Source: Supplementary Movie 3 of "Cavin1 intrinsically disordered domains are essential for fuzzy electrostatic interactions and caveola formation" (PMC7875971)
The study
Cavin1 is a cytosolic protein that works with caveolin-1 at caveolae, small pits of the plasma membrane. It has three disordered, negatively charged regions (DR1, DR2, DR3) alternating with two positively charged helical regions. The authors delete or mutate the disordered regions and test what this does to the protein in the test tube and in cells.

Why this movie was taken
It is a fluorescence recovery after photobleaching (FRAP) experiment on Cavin1 lacking its C-terminal region (ΔDR3). Live human PC3 prostate cancer cells, which make caveolin-1 but no cavins of their own, express GFP-Cavin1-ΔDR3 (green, the only channel) and were treated with 10 µM nocodazole, which depolymerises microtubules. A small region containing GFP-labelled protein is bleached with a 488 nm laser; the bleach frame is not stated. Single panel; one frame per second, 129 frames; the printed number is the frame number. Scale bar 5 µm.

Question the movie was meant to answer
How is the GFP-tagged protein distributed in the treated cell, and how does its fluorescence behave over time, inside and outside the bleached region?

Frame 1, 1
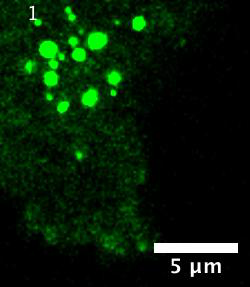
Cavin1 normally joins caveolin-1 at the plasma membrane. Its positively charged helical regions assemble into coiled-coil oligomers and bind acidic lipids, while the negatively charged disordered regions are thought to keep these contacts weak and reversible. PC3 cells supply caveolin-1 but no cavins, so the GFP-tagged ΔDR3 protein is the only cavin that could build a coat here.

Instead of mainly decorating the cell surface, much of the mutant has gathered into compact, mostly rounded bodies in the cell interior, from about 0.3 to 1.2 µm across. The larger ones far exceed a single caveola (roughly 60-80 nm). A dilute pool remains in the cytoplasm, with faint patches near the cell margin that may be membrane-associated protein. In the same study's movie of cells without nocodazole, ΔDR3 coats long microtubules and forms no such bodies in view. Nocodazole has therefore probably removed the filaments that held the protein, which then collected with itself; loss of DR3 probably exposes positive charge that favours both states. Roundness alone cannot separate a liquid droplet from a gel, an aggregate or coated membrane, and the bodies are too saturated to show whether they are filled.

FRAP will test this: recovery would mean that molecules exchange or rearrange, whereas a lasting dark region would mean they are held in place. None looks obviously bleached yet, so this is probably the starting state.

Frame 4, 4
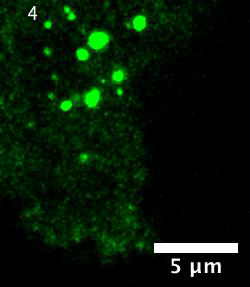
The laser has now destroyed the GFP signal in one cluster of ΔDR3 bodies, and the cell's own exchange of protein must refill it. Between clocks 3 and 4, two of the large bodies and several small neighbours on one side of the group lost nearly all their fluorescence together, while bodies a micrometre or two away stayed bright. Such an abrupt, localised loss fits bleaching rather than dissolution or transport, so the dark protein is probably still in place. A body at the edge of the region shrinks slightly, from about 0.8 to 0.75 µm, and may have been clipped.

Faint spots remain where the two large bodies and one small neighbour sat. They could be unbleached protein or the first exchange within the second, and one frame cannot separate these. The cytoplasm between the bodies also falls by more than half, in a patch roughly 3 µm wide, while the distant cytoplasm is unchanged. The dilute pool was therefore bleached too and has not refilled within the second. Freely diffusing GFP would probably do so, which suggests that cytosolic mutant moves as larger or transiently bound assemblies, although haze from the bright bodies adds to this signal.

Before the bleach, the large bodies kept their shape and shifted only slightly, whereas small ones jostled and changed outline, suggesting local mobility that does not need intact microtubules.

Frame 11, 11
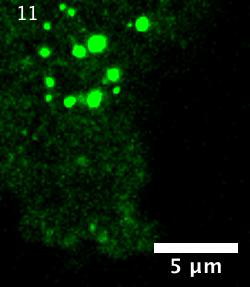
The bleached ΔDR3 bodies are refilling with fluorescent protein, so they exchange molecules with their surroundings within seconds. The two larger ones rise steadily from faint spots at clock 4 to bright, compact bodies about 0.6 µm across by clock 11, still much smaller than before the bleach and with roughly a third of their earlier summed signal. A small neighbour below them recovers less evenly. All three do so almost in place, and no bright body is seen to reach or fuse with them. About four other small bodies in the region have not returned; they may be recovering below detection or have left focus.

The cytoplasm around them regains much of its lost signal over the same seconds. The source is therefore probably the dilute cytosolic pool, with unbleached mutant diffusing in as bleached copies leave. This steady gain also supports the earlier view that the bleached protein stayed put.

Such turnover argues against a rigid aggregate and fits a liquid-like body, though weak, reversible binding to a membrane or scaffold could do the same. Some spontaneous GFP recovery cannot be excluded.

Unbleached bodies stay bright, but saturation would hide modest losses. They drift by fractions of a micrometre, and the largest touches its neighbour without visibly fusing.

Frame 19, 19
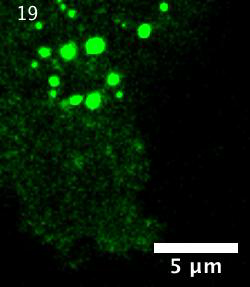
The bleached ΔDR3 bodies are still filling, so exchange is not over after the first seconds. Both larger ones widen from about 0.6 to 0.65-0.7 µm between clocks 11 and 19, and their summed signal climbs to nearly half the pre-bleach level. Saturation makes these fractions approximate, and no plateau is visible yet.

Bodies also change shape, without clear fusion. At the cluster's lower edge, a large body takes on a lobe at clock 12, where dimmer material had lain beside it, and is pear-shaped by 15. By 18 it is back to its earlier size and slightly oval outline. The smaller body beside it touched it at 17 and now trails dim material, so the material may have been passed back or have lain at another depth rather than been absorbed.

The body beside the largest, which had sat at the edge of the bleached region, widens by about a fifth and rounds up as it moves away. It may be refilling a clipped side, taking in a small bleached neighbour or coming better into focus.

Contact does not guarantee fusion: this body separates from the largest again, and two bleached bodies touch at clock 16 but are distinct by 17. They may have passed at different depths, or a surface layer or tether may resist merging. Drift of about half a micrometre or more continues despite nocodazole, probably through cytoplasmic agitation.

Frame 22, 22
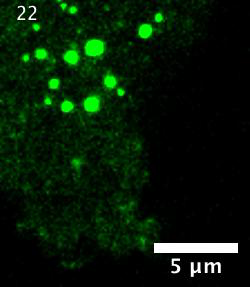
The ΔDR3 bodies deform and rebound like soft droplets, yet close contact still does not make them merge. One medium body lies stretched beside a larger neighbour from clock 19 to 21, pointing toward a faint tail of material on its far side. By 22 it has moved about half a micrometre away and become nearly round, and the tail is gone. Surface tension would round it within about a second once whatever stretched it let go, and it may have taken in the tail. A tilt, or two bodies overlapping in depth, could look the same.

A second, small body nearly touches its neighbour at clock 20, then sits about 1 µm away by 22, so a short encounter or a depth offset probably prevents fusion.

Several small bodies travel 0.5-0.7 µm in different directions while the largest shifts only about 0.1 µm, which fits random agitation better than directed transport. None visibly dims, so recovery holds within the limits of saturation.

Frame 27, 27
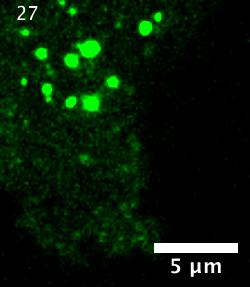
Small ΔDR3 bodies are now docking on larger ones, and some may be handing over material, as expected if their contents stay soft. A dimmer fragment appears between the two bodies at the lower edge of the cluster at clock 24. It forms a lobe on the smaller one at 25, a bump on the larger one at 26, and by 27 both are compact again. The fragment has probably been transferred or absorbed, though a small droplet crossing at another depth could look the same. By 27 the largest body has a side lobe where a faint spot had lain nearby, and a small body further along touches its neighbour through a narrow neck. Neither contact has rounded up yet.

One small body covers about 1.2 µm between clocks 22 and 24, then nearly stops, while its neighbours barely move. This could be a local push or residual directed transport, so random agitation is less certain for this body. Another fades within a second, probably by leaving focus. The larger bleached body has widened only slightly more, to about 0.75 µm, so its exchange is now slow; saturation hides exchange in the unbleached bodies.

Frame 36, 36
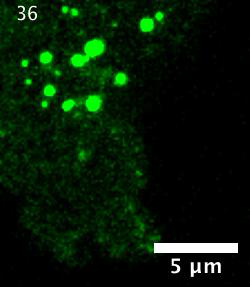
The ΔDR3 bodies touch and separate more often than they merge, so their contacts are adhesive but slow to become fusion. The small body that was necked onto a medium one at clock 27 has pulled free by 31 and sits about 0.8 µm from its centre by 36. The lobe on the largest body seems to move around its edge and bridge to a neighbour by 35. At 36 it protrudes mainly from that neighbour, so it may be a separate droplet passed along surfaces. Overlap in depth could look similar.

At the cluster's lower edge, dim material reappears between the two bodies by 31, so my claim at 27 that the fragment was absorbed looks doubtful. The smaller body stays elongated through 36, too long for rounding within a second. It could be viscous, tethered or two unfused droplets.

Another small body moves nearly 2 µm by about 31, then stalls, again suggesting brief pushes or residual transport. No obvious fluorescence loss follows recovery, though saturation limits this.

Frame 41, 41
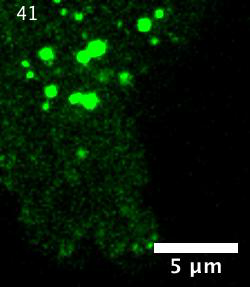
The ΔDR3 bodies are now being drawn into closer contact, and two pairs may be starting to fuse. At the cluster's lower edge, the two bodies were still distinct at clock 38. A thin bridge joins them by 39 and a broad neck by 40, as their centres close from about 1.5 to 0.9 µm. A neck that widens within a second or two is what two soft droplets would form as surface tension pulls them together. Both lobes are still evident at 41, however, so coalescence is incomplete and overlap in depth remains possible.

The protrusion on the largest body's neighbour disappears by 37, leaving that neighbour rounder. It was therefore probably absorbed there, rather than simply passed along surfaces as I suggested at 36. This neighbour then presses against the largest body, with a wide junction by 41.

The larger bleached body widens from about 0.76 to 0.8 µm or slightly more, so slow refilling probably continues, although better focus could look the same. A body to the side dims between 40 and 41 while a small one brightens near the upper pair, most likely because they are leaving and entering focus.

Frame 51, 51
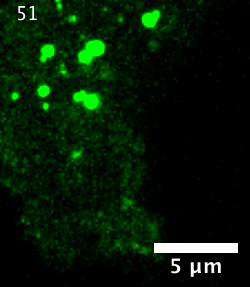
The ΔDR3 bodies adhere but do not coalesce over these ten seconds, so the fusion I suspected at clock 41 has stalled or never began. The lower pair looks broadly joined at 43-44, yet a clear notch separates its lobes again by 48-51. The pair beside it stays a doublet with its centres about 0.8-0.9 µm apart. Both pairs turn slightly as units, which favours real attachment over chance overlap in depth.

New contacts form too: near the cell's upper edge, a smaller body closes from about 1.1 µm to dock on its larger neighbour by 48 and remains a lobe at 51. Another small one drifts onto a medium body by 51, while its former companion wanders about 1.5 µm away.

Rapid exchange of protein therefore does not mean rapid flow of whole bodies. High viscosity, a partly gelled interior or a lipid or protein surface layer could probably hold fusion back. Bodies that fade, including one to the side by 44, have probably left focus.

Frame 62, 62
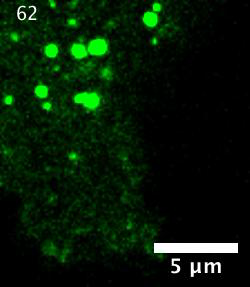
The ΔDR3 bodies mostly let go of one another over these eleven seconds, so their contacts are reversible and several had not become fusion. The smaller body near the cell's upper edge is off its larger partner by clock 53 and sits about 0.8 µm from its centre at 62. The one docked on a medium body also detaches by 53 and drifts to about 1.4 µm by 60. The large upper pair parts more slowly: its broad junction narrows from about 57, and its centres move from roughly 0.8 to nearly 1.2 µm apart, leaving two rounded bodies barely touching. That weakens my clock 51 reading of firm attachment for this pair; weak adhesion or partial overlap in depth fits better.

The lower pair stays joined and elongated, its notch varying without any rounding up. Its contact is probably stronger, or its fusion is slowed by viscosity or a surface layer. The separated bodies are round, as surface tension would make them. None visibly dims, so recovery persists within the limits of saturation.

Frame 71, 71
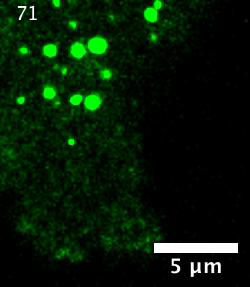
The ΔDR3 bodies at the cluster's lower edge come apart after about 30 seconds in apparent contact, so even the most persistent contact can end without coalescence. The pair keeps its broad junction and shifting notch through clock 69. By 71 a dark gap separates the bodies, with their centres moving from about 0.7 to 1.0 µm apart. The larger is round and the smaller only slightly oval, as expected if each kept its own volume and surface tension. This corrects my clock 62 reading of stronger contact or slowed fusion: reversible adhesion or partial overlap in depth now fits better. A surface layer, perhaps protein or lipid, could keep them distinct, but these frames cannot show one.

The upper pair still barely touches, closing briefly around 67-68. A small body below the cluster moves about 0.8 µm, mostly after 65, so mobility persists despite nocodazole. Another small body fades while one to the side brightens, probably through changes in focus. The large bodies remain saturated, so exchange cannot be assessed further.

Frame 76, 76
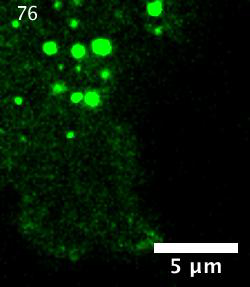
The two largest ΔDR3 bodies complete their separation without having merged. Their centres move from about 1.2 to 1.4 µm apart, and dark cytoplasm now separates them. Both remain round and similar in size, which supports reversible contact, or partial overlap in depth, over stalled fusion. The lower pair stays at about 0.9-1.0 µm while its gap closes and reopens, so that separation is marginal; shallow repeated contact and blur between neighbouring edges would look alike.

A medium body moves about 0.6 µm toward the cluster's interior and becomes dim and diffuse from 73 onward. Its neighbours stay bright, so it is probably leaving the focal plane, although partial dissolution cannot be excluded.

A small body at the side seems to jump about 1 µm between 74 and 75, if it is the same one, whereas the isolated body below wanders back and forth. Mobility therefore remains uneven despite nocodazole, mixing apparent jitter with occasional fast pushes or residual transport.

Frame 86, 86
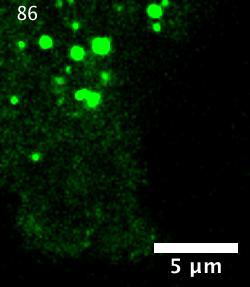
The ΔDR3 bodies keep cycling between contact and release, so sticking is brief and still does not lead to coalescence. The lower pair joins broadly at clocks 77-78, is parted by a dark gap at 80, touches at 81, opens again at 82, and swings between a neck and a narrow seam until 85. By 86 its junction is broad, with the centres only about 0.7 µm apart, but both lobes remain distinct. Given its history, re-contact or overlap in depth is likelier than fusion. Two tiny bodies also converge into one elongated spot at 79, and two spots are visible again by 80-81.

The largest pair closes to about 1.2 µm at 78, still with dark cytoplasm between, then opens to about 1.6 µm by 85, so its members stay separate.

One small body below the largest dims from 79 to 84, then brightens in place, which favours movement through focus over dissolution. The medium body that dimmed earlier stays dim, so its fate is open.

The isolated body dims at 84, then runs about 2 µm toward the cell's lower side in two seconds. It is caught partway, bright and compact, at 85 and stops by 86. Roughly 1 µm per second in one direction fits a rapid push or residual transport better than diffusion of a body this size.

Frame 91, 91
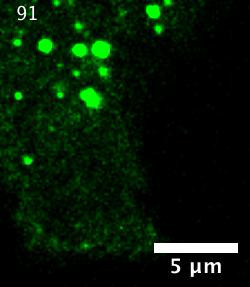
The lower pair of ΔDR3 bodies is drawn into its tightest contact so far, which could be early coalescence but is not yet proof of it. Their junction pinches at clock 87, then broadens each second. By 90-91 the centres are only about 0.4-0.5 µm apart, down from 0.7, and the outline is shorter and thicker, as surface tension would make it if the contents were joining. A shallow notch persists, however, and this pair has separated before, so tilting or sliding past each other in depth would look much the same. Only lasting rounding would settle it.

The largest pair also closes again, from roughly 1.5 to 1.3 µm between centres, but keeps a dark gap.

The small body below the largest dims and re-brightens once more, and another spot appears at 89 and is nearly gone by 91. Both fit movement through the focal plane better than dissolution and re-formation. The isolated body drifts about half a micrometre, so mobility without intact microtubules continues.

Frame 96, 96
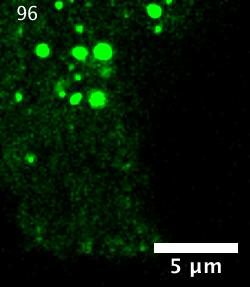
The ΔDR3 bodies in the lower pair part again after their tightest contact, so they had not coalesced and my clock 91 suggestion of early fusion was wrong. Their notch deepens at clock 92, the junction narrows to a neck by 94 and is gone by 95, and the centres move from about 0.45 to 1.3 µm apart by 96. That two bodies of unequal size re-emerge points to reversible sticking, or one sliding over the other in depth. The smaller stays oval for at least two seconds after release, so it may be viscous, tilted or an unfused doublet; surface tension does not round every body within a second.

A small body at the cluster's outer side runs about 1.7 µm inward from 91 to 94, keeping its direction, then disappears beside a medium body. Residual transport or a local push could drive this; absorption and loss of focus look alike here. The body below the largest blurs and dims, probably by leaving focus.

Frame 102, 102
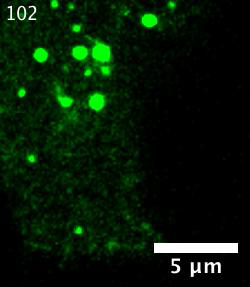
Small ΔDR3 bodies are being taken up by, or lost behind, larger ones at two sites, and one sequence is the most fusion-like so far. Near the cell's upper edge, a small body about 1 µm from its large neighbour closes in steadily, touches it by clock 99-100, is a blunt lobe at 101, and by 102 only one smooth oval remains. Smoothing within two seconds fits a soft droplet absorbing another, and such a small addition would barely enlarge it. It could instead have slid above or below its partner, so lasting unity matters.

The smaller member of the former lower pair retreats to about 1.9 µm from its partner and meets a small spot and the dim material beside it. By 102 it is teardrop-shaped with a faint tail, a junction that has not rounded up.

The body below the largest sharpens again almost in place from 99, supporting focus change over dissolution. A spot appearing near the lower cell margin at 98 has probably entered focus.

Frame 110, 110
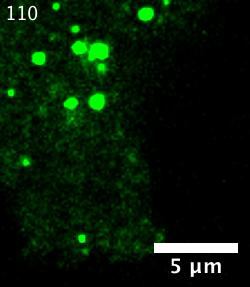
The ΔDR3 bodies keep meeting small neighbours, and the uptake near the cell's upper edge is less clean than it looked. A blunt lobe returns at clock 104 on the side where the small body had docked, so the smooth oval at 102 was not lasting fusion; the partner had probably turned behind or in front of it. From 105 to 110 no separate partner is seen. The body stays slightly oval and no wider than before, about 0.9 µm, although so small an addition would hardly show. Delayed merging of soft contents and a partner hidden in depth both remain possible.

A second uptake may be starting at the largest body. A small body that lay about 1.4 µm from its centre moves alongside another small body by 107, then is gone from there by 108, when a lobe appears on the largest body's nearby edge. At 110 the lobe is still distinct, so this is docking, not completed fusion.

The former lower pair's smaller member shows a separate spot at its tip at 105, then becomes one compact but irregular body by 107. It has probably absorbed the spot, though overlap could look the same.

The spot near the lower margin vanishes and returns, most likely through focus changes.

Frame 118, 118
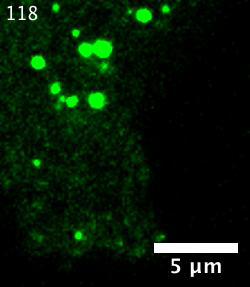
Small ΔDR3 bodies still dock without always merging, and only the uptake at the largest body now looks plausible. Its lobe blurs into faint material by clock 111 and is gone by 113, leaving a smooth outline, so the contents may have flowed together, although the lobe could have left focus. The largest body then closes on its neighbour, with centres moving from about 1.2 to 1.0 µm apart and a narrow neck by 117-118. This pair has parted before, so it is probably re-contact.

The spot I thought absorbed by the former lower pair's smaller member re-emerges at 111, touches again at 115 and is distinct at 118, so that reading was probably wrong. A faint spot also appears beside the supposedly fused upper body from 114, slightly weakening that case.

A diffuse patch sharpens into a body about 0.6 µm across between 115 and 118. Refocusing is likelier than condensation this fast, and it may be the medium body that dimmed earlier.

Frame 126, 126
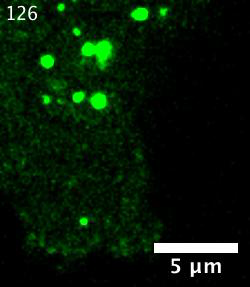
The ΔDR3 bodies keep meeting and parting without clear coalescence. The largest pair shows a thin seam at clock 119, then stays in contact to 126 with its centres about 0.7-1.0 µm apart. Its junction is broad at 120, 123 and 126 and thins at 122 and 124, so the two bodies keep their own outlines; this is adhesion or partial overlap in depth rather than a neck that steadily widens.

Dim material that has lingered beneath the largest body brightens into an attached tail at 126. A small droplet may be docking, or one below it may be coming into focus. The faint spot beside the upper oval body touches it by 124-126, leaving it pointed on that side, a contact not yet rounded.

The small spots beside the former lower pair's smaller member separate from it after 121, one to about 1.9 µm, so nothing was absorbed there. The body that sharpened by 118 blurs again from 121, supporting focus change over condensation.

The isolated body lower in the cell covers about 1.1 µm between 119 and 120, turns, wanders back slightly at 123, then moves off again and leaves the imaged field after 124. These repeated changes of direction fit local pushes better than sustained transport. The large bodies show no visible loss, within saturation.

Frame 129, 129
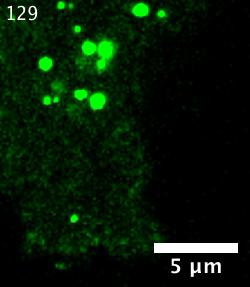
The ΔDR3 bodies end the movie still mobile and making reversible contacts, with no clear new coalescence. The largest pair loosens from a broad junction to a barely touching edge, its centres about 1.0 µm apart. The tail beneath the largest body fades at clock 127, then brightens into a compact lobe on a narrow neck by 129, so a small droplet is docked there or has come into focus. The upper oval body is smooth again by 129: its faint neighbour may have been absorbed, or may have left focus.

The small body near the lower cell margin moves about 0.7 µm toward the cluster, slows, then reverses by about 0.8 µm, which fits local agitation better than sustained transport.

Overall, the bleached bodies refill quickly at first and then slowly, without visible loss, whereas whole bodies rarely merge. The larger one is still about 0.83 µm across against just over 1 µm before the bleach, so part of its protein may turn over slowly or be lost. Probably the mutant forms dynamic, condensate-like assemblies that do not need DR3 or intact microtubules to persist, with viscosity or a surface layer slowing fusion. Since ΔDR3 coats microtubules in cells without nocodazole, these bodies are probably where the protein goes once that scaffold is gone. Exchange alone does not prove a liquid.

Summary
In nocodazole-treated PC3 cells, much of the GFP-Cavin1-ΔDR3 gathers into rounded bodies of about 0.3 to 1.2 µm, above a dilute cytoplasmic pool and faint patches near the margin. In the same study's untreated cell this mutant coats microtubules instead, so loss of that scaffold probably lets it collect with itself. Between clocks 3 and 4 the laser bleaches two large bodies, several small neighbours and the cytoplasm between them, which falls by more than half. Both large bodies refill in place to about a third of their summed signal by 11 and nearly half by 19, then gain more slowly; the larger stops widening appreciably after about 40-45. Molecules therefore exchange within seconds, probably with the dilute pool. The bodies jostle, touch and part. The lower pair separates after about 30 seconds of apparent contact (71), draws together (91) and parts again (96). The two large upper bodies also separate (73-76) and re-approach (110-129). Uptake of a small body is plausible at the largest body (108-113) but doubtful near the upper edge, where a lobe returns at 104. Reversible adhesion with slow fusion fits best; overlap in depth explains some contacts.

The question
Largely answered for distribution, partly for dynamics. Bright bodies cluster in the interior with weak signal elsewhere, from 1 to 129. Bleached bodies lose signal abruptly and recover over tens of seconds, while unbleached bodies and distant cytoplasm keep theirs. Recovery looks incomplete: the larger bleached body measured just over 1 µm at clock 1, about 0.6 at 11, 0.75 at 27 and 0.8-0.9 from 40 onward. The other dims from 73, probably by leaving focus. Saturation hides a true plateau, a mobile fraction and modest losses outside the region. In the companion movies, microtubule-bound ΔDR3 regains about 15% in the first seven seconds, and DR3mut9 droplets about 40% in 54 seconds; different cells and saturation make these rough comparisons. Ordinary FRAP reports exchange and cannot by itself separate a liquid from clustered binding sites (PMC9758202).

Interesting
First, molecules exchange in seconds, yet large bodies rarely merge. A viscous interior or a surface layer could hold them apart; protein clusters at the surface do this for P granules (PMC8758715). In the DR3mut9 movie two droplets also stay a joined doublet for minutes, which makes slow coalescence more believable. I am fairly sure of the contrast, unsure of the cause. Fast volumetric imaging, half-body bleaching and correlative electron microscopy with caveolin-1 labelling would test it.

Second, the larger bleached body stays about a quarter narrower than before. With saturated signal, this could mean a less mobile fraction, depleted fluorescent protein or a focus shift. Confidence is low to moderate. Unsaturated FRAP in three dimensions, with a photoconvertible tag to follow the old protein, would separate these.

Third, some small bodies move 1-2 µm within seconds, then stall or reverse, despite nocodazole (22-24, 27-31, 91-94, and about 1 µm per second at 84-86). Actomyosin pushes, cytoplasmic flow or surviving microtubules could drive them. The movement is fairly secure, although some identities are uncertain; its driver is a guess. Tracking with a tubulin marker, with and without latrunculin or blebbistatin, would discriminate.

